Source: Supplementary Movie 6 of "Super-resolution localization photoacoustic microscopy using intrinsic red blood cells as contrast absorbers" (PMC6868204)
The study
The authors build a fast photoacoustic microscope with a galvanometer mirror scanning in water. Pulses of 532 nm light are absorbed by blood and give ultrasound signals, which are recorded in 3D. They use it on living mice and on a human finger, and test a localization method that adds no contrast agent and relies on red blood cells as absorbers.

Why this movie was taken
It shows how a localization volume is assembled. The ear of an anaesthetised, unlabelled female Balb/c mouse was scanned repeatedly over the same area, 1.5 × 1 mm, at 2.5 volumes per second (60 volumes, 24 s in all). Volumes were aligned, interpolated and averaged, local signal maxima were found in each, and their positions were superimposed. Single panel, 3D rendering; the printed counter gives the number of frames, 1 in the first and 60 in the last. Colour runs from black through red and orange to pale; no colour key or scale bar is visible in the frames seen.

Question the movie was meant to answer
How does the rendered 3D image depend on the number of volumes superimposed, and what structure, if any, can be made out?

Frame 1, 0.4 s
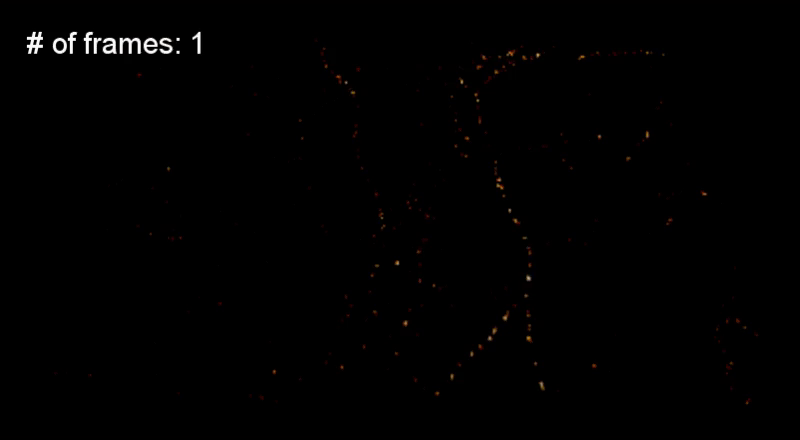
The system is the living microcirculation of the mouse ear, where small arteries feed capillaries that drain into venules. Red blood cells carry haemoglobin, which absorbs 532 nm light strongly whether oxygenated or not, while plasma absorbs little. The pigment-poor skin of an albino Balb/c mouse adds little competing melanin, so blood supplies the contrast without any label. In capillaries, red cells are known to squeeze through nearly in single file, separated by plasma gaps, so the absorbers are unevenly spaced and keep moving. The experiment tests whether this traffic, sampled every 0.4 s, eventually marks out the whole lumen of each vessel.

With one volume superimposed, the blood has marked only scattered points of the network. The best-sampled vessel already appears as a beaded chain that forks into two branches, though less than half of its length is marked, and a second, sparser winding chain runs beside it. The alignment of the points, rather than their continuity, suggests real vessels. The gaps probably reflect where no separate absorption peak was found during that 0.4 s scan, not interrupted flow. Each point is a local maximum that may be one red cell or a cluster. Isolated points elsewhere could be sparsely filled capillaries or noise. One volume cannot show flow direction, or tell arterioles from venules.

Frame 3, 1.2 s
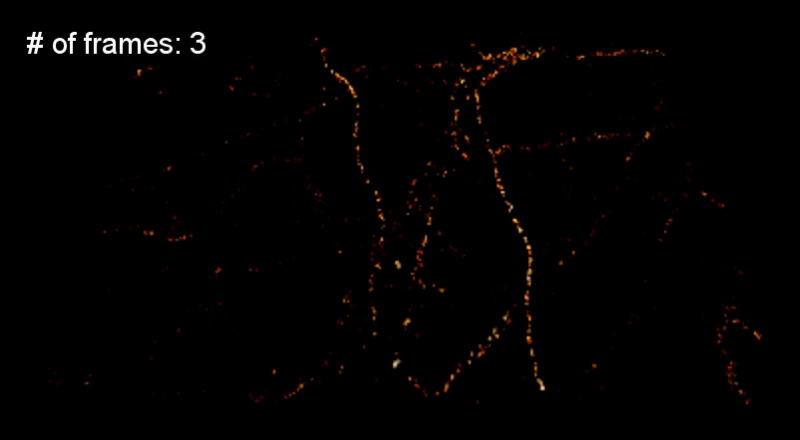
Red cells keep moving through the fixed vessel paths, so successive volumes probably catch them at new positions, and the superimposed points begin to trace the vessel courses. By three volumes about four-fifths of the forked vessel and of its winding neighbour is marked, as beaded lines with several breaks. A side branch that was only a few faint points now reaches the forked vessel as a dotted line, and a sparse chain runs between the upper ends of the two vessels. New points fall mostly along these paths, which random noise would not do, so some of the earlier isolated points probably belonged to thin, sparsely filled vessels.

The detections only accumulate, so brighter lines do not mean more blood, vessel growth or dilation. Apparent junctions could still be vessels crossing at different depths. Between the two main vessels, one isolated spot has thickened in place: possibly a vessel running in depth seen end-on, or slow-moving cells.

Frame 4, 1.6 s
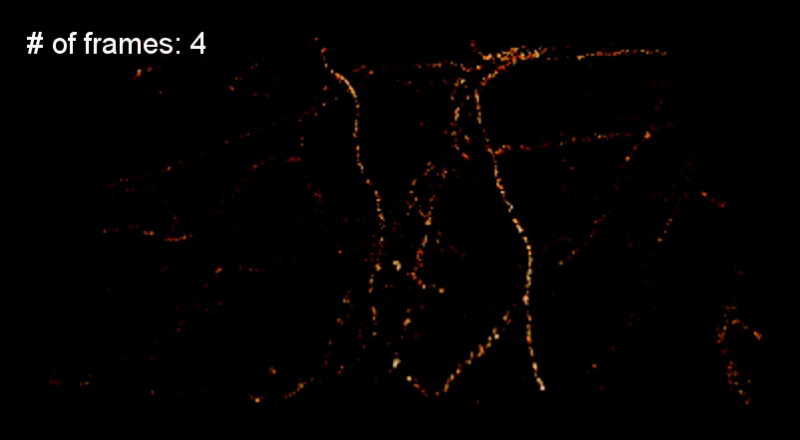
Red cell traffic through the finer vessels is now adding most of the visible detail. Between the two main vessels, scattered points have joined into a small curved link, so a thin vessel there appears to split or loop, as capillaries often do. At the 0.4 to 1.4 mm/s reported for mouse brain capillaries [PMC7758475], a red cell moves roughly 160 to 560 micrometres in 0.4 s; ear capillaries may differ. Each volume therefore probably catches largely different cells, and neighbouring points should not be read as one cell's track.

The two main vessels keep their courses and gain little; several gaps persist, so four samples are still too few. Their chains are mostly about one point wide, so they show the vessels' course but not yet their lumen width. The isolated spot has broadened into a bent cluster, which argues against one stationary cell, though small alignment errors could also spread it.

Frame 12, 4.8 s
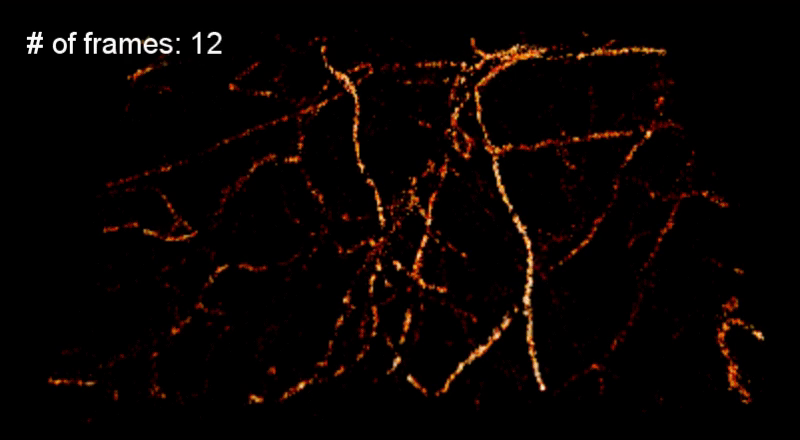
The ear's finer microvessels now emerge as dotted chains that begin to connect into a mesh, because eight more volumes have given sparsely filled vessels more chances to be caught with a red cell inside. Faint dotted paths on both flanks have become long curving lines; one on the left now reaches the top of the winding vessel. The two main vessels are almost fully marked, but the faint ones still carry points along only about half of their length, so finding thin vessels is far from finished. This graded filling is the pattern expected from repeated sampling of fixed channels, rather than newly perfused vessels, though recruitment cannot be excluded.

Beside the upper forked vessel, scattered points have closed into a small ring. A companion top-view map of the same field shows curved strands and a separate round patch here but no closed ring, so overlap in depth is more likely than a capillary loop. The curved link I described between the main vessels now looks more like one continuous vessel with a tangle of finer ones beside it, so that loop is doubtful. The isolated spot has lengthened toward this vessel, favouring a short vessel segment over one seen end-on. The main vessels look fuller, but their true lumen width remains uncertain.

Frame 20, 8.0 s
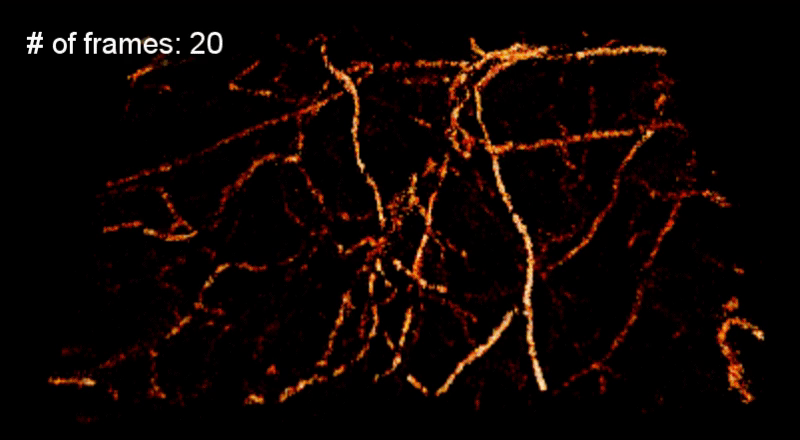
The ear's microvessels keep the same layout, while passing red cells both fill known courses and bring out further thin ones. The long curved vessel on the right flank changes from dotted to nearly continuous, as do several thin vessels on the left. A thin upright strand just above the side branch of the forked vessel appears almost from nothing, and a faint tail running from the vessel between the main ones toward the fork becomes a line. The filling is gradual, with no burst that would suggest a sudden opening of capillaries.

Some gaps stay empty, such as the one between the ring and the vessel just below it. After 20 volumes, chance spacing of red cells explains these less well; the vessel may dip out of focus, give too weak a peak, or simply end its visible course there. Faint short streaks beside the forked vessel could be thin capillaries, but accumulated false peaks remain possible.

The ring has partly filled from the side nearer the forked vessel, which fits strands lying over a separate patch of blood signal better than a loop enclosing tissue. Two strands still run side by side above it, possibly paired microvessels.

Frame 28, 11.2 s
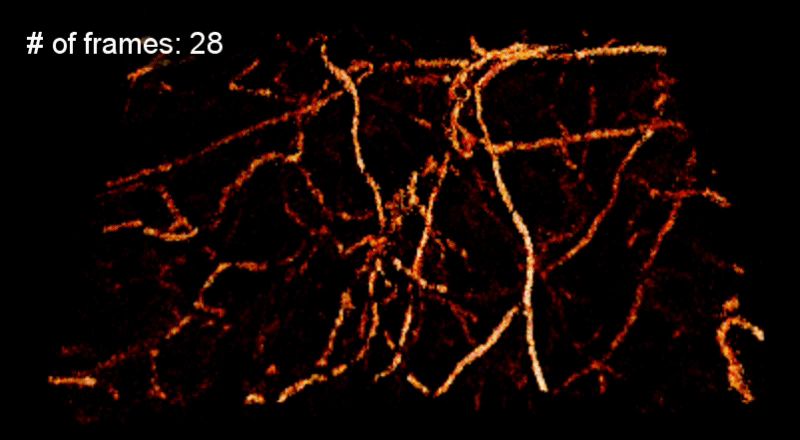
The ear's microcirculation keeps its layout, and passing red cells now mostly re-mark paths already found. The main vessels change little, except that the small gap where the branch of the forked vessel meets its stem partly fills. The gain is in thin vessels: the long vessel running from the left edge to the top of the winding vessel loses many of its breaks, a dotted strand left of the winding vessel closes into a smoother curve, and the long vessel between the two main ones becomes almost unbroken. Vessels that fill this late may carry few red cells, as the uneven splitting of cells at branch points shown in cortical capillaries would cause [PMC6750893], or they lie deeper and give weaker peaks.

Above the earlier ring, which has filled further, a second, smaller ring is now clear between the two side-by-side strands. The companion top-view map shows only a bright spot where strands meet here, so strands overlapping in depth are more likely than a cross-connecting loop. The gap just below the earlier ring stays open after 28 volumes, further weakening chance cell spacing as its cause.

Faint points also build up between vessels. Some align into streaks, perhaps sparse capillaries; the diffuse remainder is more likely false peaks, which also accumulate.

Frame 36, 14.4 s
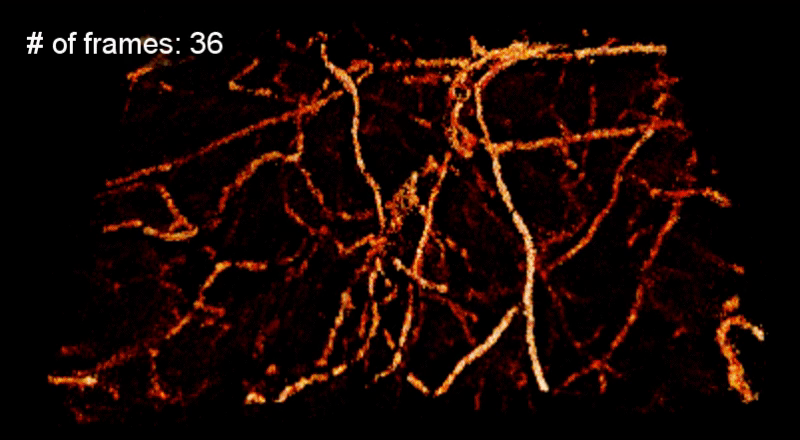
The microcirculation still shows no change of layout. Only about a third of the signal these eight volumes add falls on the middle of vessels; much of the rest thickens their edges, and about a quarter lands well away from any clear vessel, where the haze roughly doubles in area. The forked vessel and its winding neighbour are already well sampled and barely change. Right of the forked vessel, a faint strand running down from near the junction with the curved side vessel gains points gradually and now reads as a course, as does a thin upright strand near the top, though it is still broken. Their slow build-up along lines favours sparsely perfused or deeper capillaries over noise, though both remain faint.

Between the main vessels, the tangle fills into a denser, finely meshed patch. It could be interconnected capillaries, but the companion top-view map separates it into a kinked vessel and dotted strands beside it, so strands overlapping in depth are more likely; small position errors would also blur it. The earlier ring's centre keeps filling, further weakening the loop reading, while the smaller ring above stays open. Below the filled ring, a few points narrow the gap without clearly bridging it, so a weakly detected connection remains possible.

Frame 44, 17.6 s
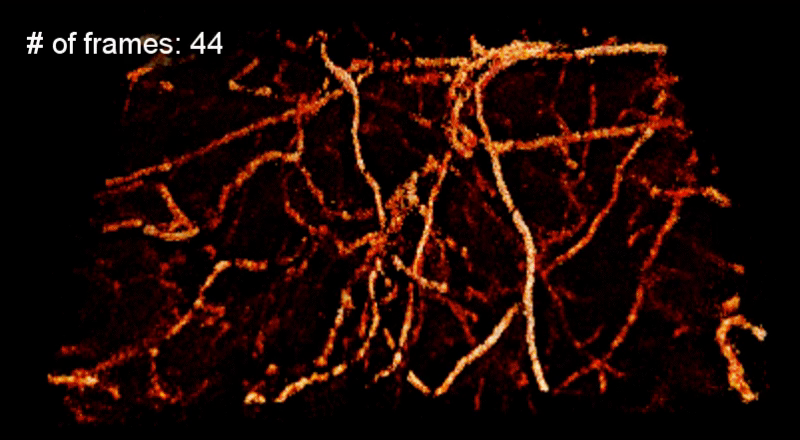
The ear's microcirculation keeps its layout, and passing red cells mostly re-mark known courses, with no visible recruitment. Discovery of vessels is near a plateau, but detection is not: each volume still adds about as much signal as before, and a third of it now lands well away from any clear vessel. The haze between vessels again roughly doubles in area, from about 2 to 5%. It could be false peaks or very weak, deeper vessels; this map cannot separate them.

The vessels' own gains are small. On the left flank, points close the notch at the junction of two short vessels, and a faint side twig of the lower diagonal vessel becomes denser. The larger ring near the forked vessel keeps filling, while the smaller one above it keeps an open centre.

Perfused capillaries in mouse cortex are reported to pass about 35 to 40 red cells per second on average [PMC6716780], so after 44 volumes over about 17 s, lasting breaks, as in the short bright vessel at the lower margin left of the winding vessel, probably reflect depth or weak peaks more than missing cells. A capillary carrying only plasma would stay invisible. Beads along the diagonal vessel are irregularly spaced. In the companion top-view map, detections cluster on a regular scan grid, so bead spacing should not be read as cell spacing.

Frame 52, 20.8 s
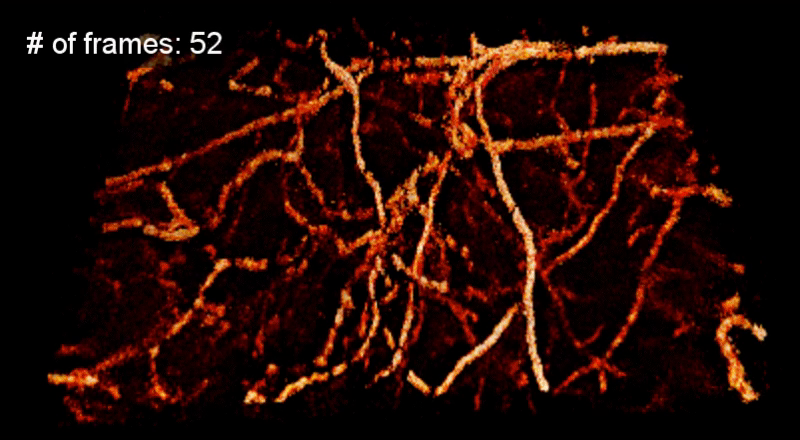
The ear's microcirculation shows no clear new course and no change of layout: red cells crossing its vessels are re-marking the same channels. The main change is between vessels, where the haze spreads from about 5 to 7% of the area, so more volumes now also cost contrast. Left of the winding vessel, the outer thin strand fills further but stays broken near its upper end, and the forked vessel barely changes. Constant routes over about 21 s fit steady perfusion, but an accumulating map would hide a vessel that slowed or stopped after it was first marked.

In the patch between the main vessels, the small dark pores shrink from about 17 to 12% of its area, while the larger oval gap beside it stays dark. Tissue between capillaries holds no red cells, so true mesh pores should stay open as that gap does. The filling therefore favours vessel strands overlapping in depth, which the companion top-view map partly separates, over a mesh of interconnected capillaries, though position errors could also blur a real mesh.

The larger ring near the forked vessel is now mostly filled. The smaller one keeps a tiny open centre; since the top-view map shows no ring there, overlapping strands remain more likely than a cross-connection.

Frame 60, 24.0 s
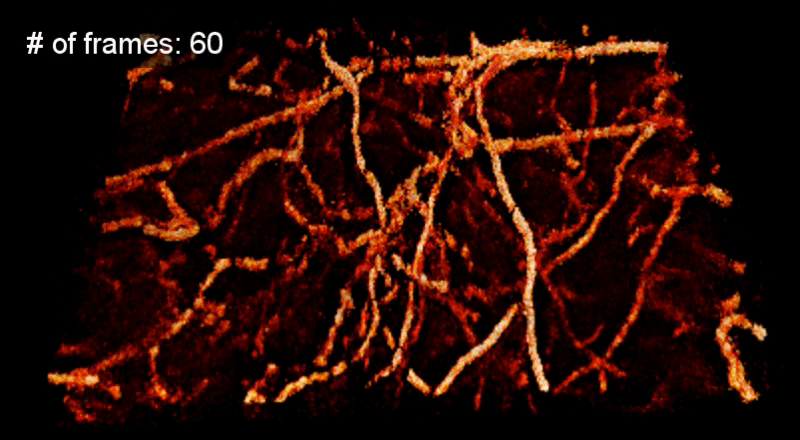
The ear's microcirculation ends the movie with the layout it had at about 28 volumes, when some 95% of the length of its faint courses was already marked. Over these last eight volumes, little of the added signal falls on the middle of vessels: about half widens their edges and more than a third joins the haze between them, which reaches about a tenth of the area. Widening in such a map reflects accumulated detections and position scatter, not dilation. The faint curved strand right of the winding vessel gains slightly. The break near the top of the outer arc left of the winding vessel persists, more likely from depth or weak peaks than from missing cells.

The vessel below the larger ring now touches it in this view. The companion top-view map shows only scattered points between them, so this may be thickening or overlap rather than a connection. In the patch between the main vessels, pores shrink further, from about 12 to 8%, mostly in the first four of these volumes, which again favours overlapping strands or position scatter over a clean mesh.

Overall, a few volumes mark the main vessels, twelve mark about half of the thin courses and 20 to 28 nearly all; the rest mainly thicken lines and raise the haze. The result is a branching microvascular map, but it cannot separate arterioles from venules, show flow direction, or reveal capillaries carrying only plasma.

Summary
In the mouse ear, red blood cells carry haemoglobin that absorbs 532 nm light, while plasma absorbs little, so moving blood supplies the contrast. Each volume catches absorption peaks at scattered positions inside fixed vessels, and superimposing them traces vessel courses. At 0.4 s, blood marks parts of a beaded forked vessel, a winding neighbour and isolated points. By 1.2–1.6 s about four-fifths of these vessels is marked, and side branches and thin links appear. Thin vessels emerge gradually: about half of their length is marked by 4.8 s, five-sixths by 8.0 s and nearly all by 11.2 s. From 17.6 to 24.0 s, red cells mainly re-mark known courses, while lines widen and haze between vessels grows markedly. The layout never changes, and no burst of filling suggests capillary recruitment. Steady perfusion fits this, but an accumulating map cannot show a vessel slowing or stopping. The map's growth therefore reports repeated sampling of blood, not vessel growth or dilation.

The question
The rendered image becomes denser and more continuous as volumes accumulate, with diminishing returns for vessel courses. One volume (0.4 s) shows fragments of the main vessels; four (1.6 s) give their courses; twelve (4.8 s) mark about half of the thin courses, 20 (8.0 s) about 84% and 28 (11.2 s) about 95%. After that, lines thicken and haze rises: the lit area between vessels grows from about 1% at 28 volumes to 10% at 60 (24.0 s), and vessel-to-background contrast falls about threefold. The structure is a branching microvascular network. The movie answers clearly for vessel courses, but only partly overall. Depth is hard to judge, and the theoretical axial limit given for a closely related later system is over 114 micrometres [PMC9095876], so some junctions may be overlaps. With no scale bar or reference image, lumen width, resolution and the false-peak rate cannot be measured.

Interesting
First, vessels fill at different rates: the forked vessel is about four-fifths marked by 1.6 s, whereas faint strands to its right remain incomplete at 17.6 s. This could reflect uneven red cell supply between branches; depth or weak signal is equally possible. Counting labelled red cells in the same vessels by fast optical microscopy would separate these. Confidence: moderate for the pattern, low for the cause.

Second, several thin vessels converge on a finely speckled patch between the main vessels (11.2–24.0 s), whose pores slowly close. The companion top-view and rotation movies separate it into a kinked vessel and several slender strands, so overlap in depth is more likely than a fine capillary mesh. Strands gathering around a hair follicle or a draining confluence remains a guess. Confidence is moderate for overlap, low for identity; endothelial and follicle staining would test it.

Third, two strands run side by side near the upper forked vessel, and the rings seen between and below them are absent from the top-view map, so the rings are probably projection overlaps. The strands could be an arteriole and venule, which often travel together. Confidence is low; oxygen saturation from a second wavelength, flow direction and smooth-muscle staining would identify them.

